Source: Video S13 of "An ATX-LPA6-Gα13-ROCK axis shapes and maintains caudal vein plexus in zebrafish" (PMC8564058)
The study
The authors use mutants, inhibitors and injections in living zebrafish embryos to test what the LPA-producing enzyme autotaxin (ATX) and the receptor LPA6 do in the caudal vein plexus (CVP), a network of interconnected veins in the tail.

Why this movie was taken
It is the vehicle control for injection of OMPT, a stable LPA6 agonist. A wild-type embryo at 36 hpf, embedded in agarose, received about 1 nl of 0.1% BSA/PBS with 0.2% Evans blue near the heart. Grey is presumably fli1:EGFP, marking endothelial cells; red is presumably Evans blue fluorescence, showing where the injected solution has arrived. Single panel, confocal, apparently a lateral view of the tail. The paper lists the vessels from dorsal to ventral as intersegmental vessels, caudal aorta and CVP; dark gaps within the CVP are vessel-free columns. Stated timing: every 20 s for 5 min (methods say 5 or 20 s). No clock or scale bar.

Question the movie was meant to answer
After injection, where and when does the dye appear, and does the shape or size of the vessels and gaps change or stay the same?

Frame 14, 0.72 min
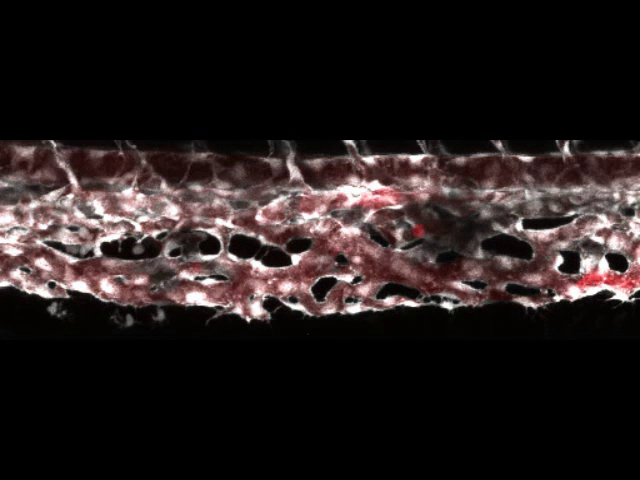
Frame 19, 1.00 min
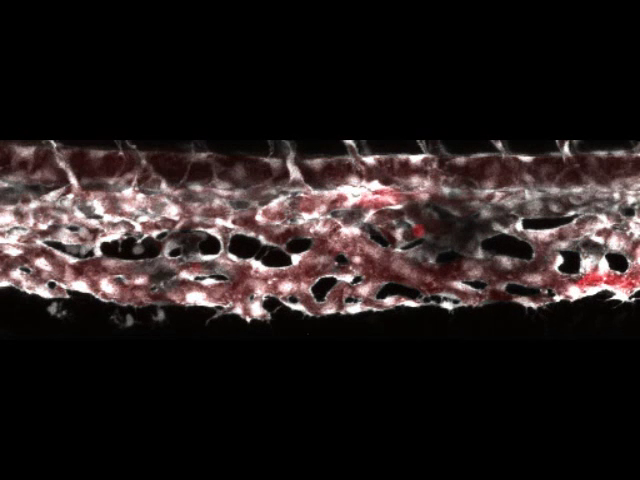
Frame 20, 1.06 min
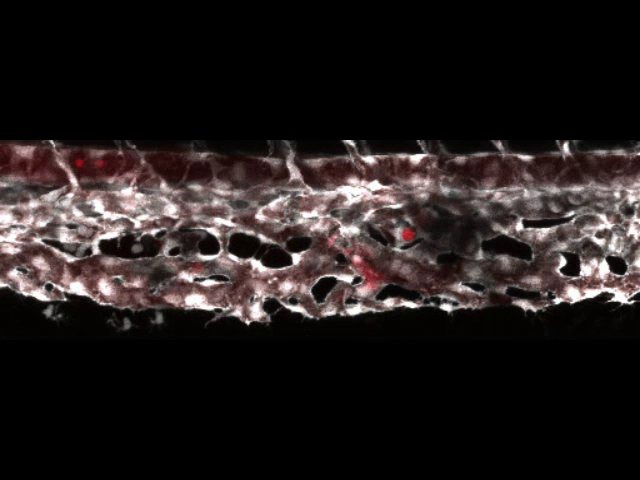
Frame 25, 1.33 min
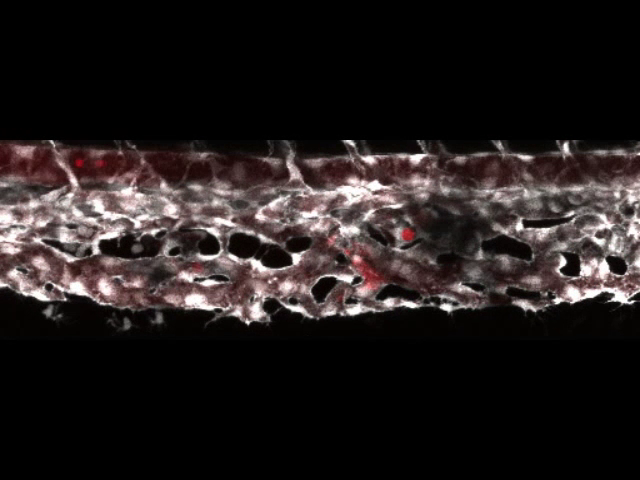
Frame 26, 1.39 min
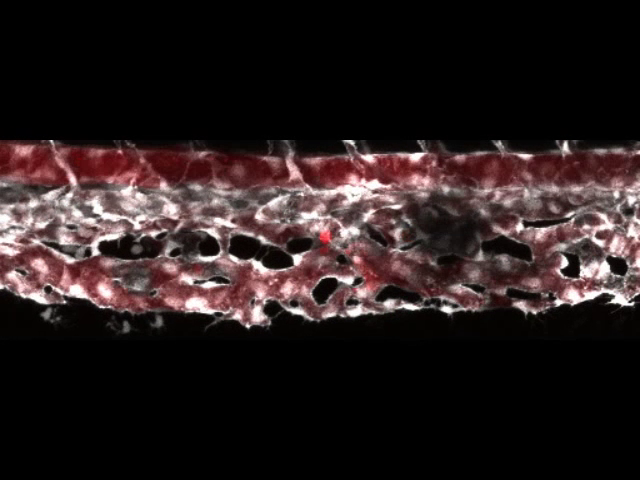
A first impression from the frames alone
Plasma dye falls below its later plateau and then rises again. Seen: Evans blue drops almost everywhere at 0.72-1.06 min, rises throughout the aorta at 1.39 min and in the ventral vein at 1.72 min, then stays near that higher level. Inference: recirculation of one instantaneous bolus does not easily explain a trough below the final mixed level. More dye probably entered late, from a depot in the pericardium, heart wall or yolk sinus. Alternatives are dye-poor blood returning from a storage site, a brief fall in cardiac output, or fluorescence rising as dye binds plasma albumin. It matters for the companion experiment: agonist dose could also arrive in two waves.

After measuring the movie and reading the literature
Injected dye dips, then returns, in fish tail
In one zebrafish embryo injected with dye near the heart, dye in the tail vessels peaked, fell to about half its final level after a minute and then rose again, artery first, which looks more like a late second entry of dye than a single dose circling round, though neither was directly seen.

What caused the dip cannot be settled here: heart, injection site and circulation time are out of view, and only one comparable embryo exists. The dip itself is real. After injection near the heart, dye filled the aorta and ventral vein by 20 s and the dorsal plexus by 40 s, fell at 60-80 s, then rose again from about 90 s. The movie holds 16 distinct images, 20 s apart, so the trough rests on two. It is present in 64 of 64 aortic tiles, 101 of 113 ventral and 79 of 90 dorsal tiles. The aortic trough was about half the final level. Grey level, sharpness and position do not explain it.

The second rise is transported dye. It reaches half height in the aorta at 92 s, in the ventral plexus at 99 s and in the dorsal plexus at 115 s, later to the right along the aorta. A detector change or dye chemistry should not follow that order.

Two sources remain. The first reader argued that one dose does not easily fall below its mixed level. As a general rule that is wrong: a compact dose undershoots between passes, and recirculation bumps are standard in dye-dilution work. Single-segment fits could not separate the models. A joint fit to three aortic segments can, within its assumptions. At equal parameter number a second input near 80 s fits better (RMSE 1.0) than one dose returning by two routes (2.1). The two-route fits also gave inconsistent circulation times, 42 to 128 s, for the same embryo. Against this, the model assumes constant flow, and its first peak is clipped in two segments. Published output of about 18.6 nl/min at 48 hpf, lower at day 1 and under tricaine, leaves a slow loop plausible.

Other movies help little. One of five, given OMPT, shows a trough and rise, but at 200-220 s after a long plateau and without clear artery-first order. Three show no early trough, one of them saturated, and one fluctuates as its vessels collapse. None is a replicate.

The same embryo is printed in Figure S11A, pale at 60-80 s, without comment. The paper uses dye only to show arrival.

My judgement is late entry about 50%, recirculation about 36%. In this embryo, exposure in the tail was uneven in time, a modest technical caution. Whether agonist doses behave alike is untested, and the published constriction score, width at 5 min relative to time 0, is not challenged.

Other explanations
1. Recirculation of one compact dose. About 36%. For: a compact bolus in a loop undershoots its mixed level between passes, so the first reader's premise fails as a general rule; single-segment fits with a loop of about 120 s have RMSE 2.5-3.5 and with two routes 0.9-1.5. PMC1955438 gives about 18.6 nl/min at 48 hpf, lower at day 1 and under tricaine, which makes a slow loop plausible; a blood volume of tens of nl is from memory. Against: loops of 60 s or less fit badly (RMSE 7.5-18); the good two-route fits gave inconsistent mean circulation times for one embryo (42, 121, 128 s) and in two of three segments a barely dispersed route (k about 96-120); it loses the joint fit.
2. Brief fall in cardiac output or dye-poor blood released from a store. About 10%. Stopped flow alone would hold dye in place (inference), but slowed flow or stored blood could shape the gap. Not testable.
3. Brightening on albumin binding or unquenching. About 2%. Should not follow aorta, ventral, dorsal order; vehicle already contains BSA.
4. Focus, gain, drift or projection timing. About 2%. Controls steady. Slices taken at different moments and clipping distort the 20 s image, but not two successive images in most tiles.

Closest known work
Nearest: PMC8194354 (opened), which states that in vivo indicator dilution curves carry a recirculation bump after the peak. Same: peak, fall, second bump. Differs: clinical bypass surgery and models, no fish, no second entry.
PMC9992234 (opened): models recirculation as a delayed, damped, dispersed replicate of the bolus, in human brain perfusion imaging.
PMC1955438 (opened): zebrafish embryo cardiac output and its fall under tricaine; no dye kinetics.
PMC8564058 (source, opened): prints this embryo in Figure S11A without discussing the dip.
Left as new: only the measured time course in one embryo, with a second wave that fits a late input better than a single dose. No paper on a second dye pass or delayed entry in a zebrafish embryo was found in ten title and abstract searches, which is weak evidence of absence.

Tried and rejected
Gain, focus and drift as cause of the dip: rejected. Repeated frames: found and allowed for. Single-route loop of 60 s or less: poor fit. Single-segment fits as a test between models: rejected, because 9-10 parameters on 16 points fit both; replaced by the joint fit, which went against my first preference for recirculation and changed it. The first model comparison returned no output. First-pass area to estimate circulation time: not used, the peak is clipped at the left and undersampled.

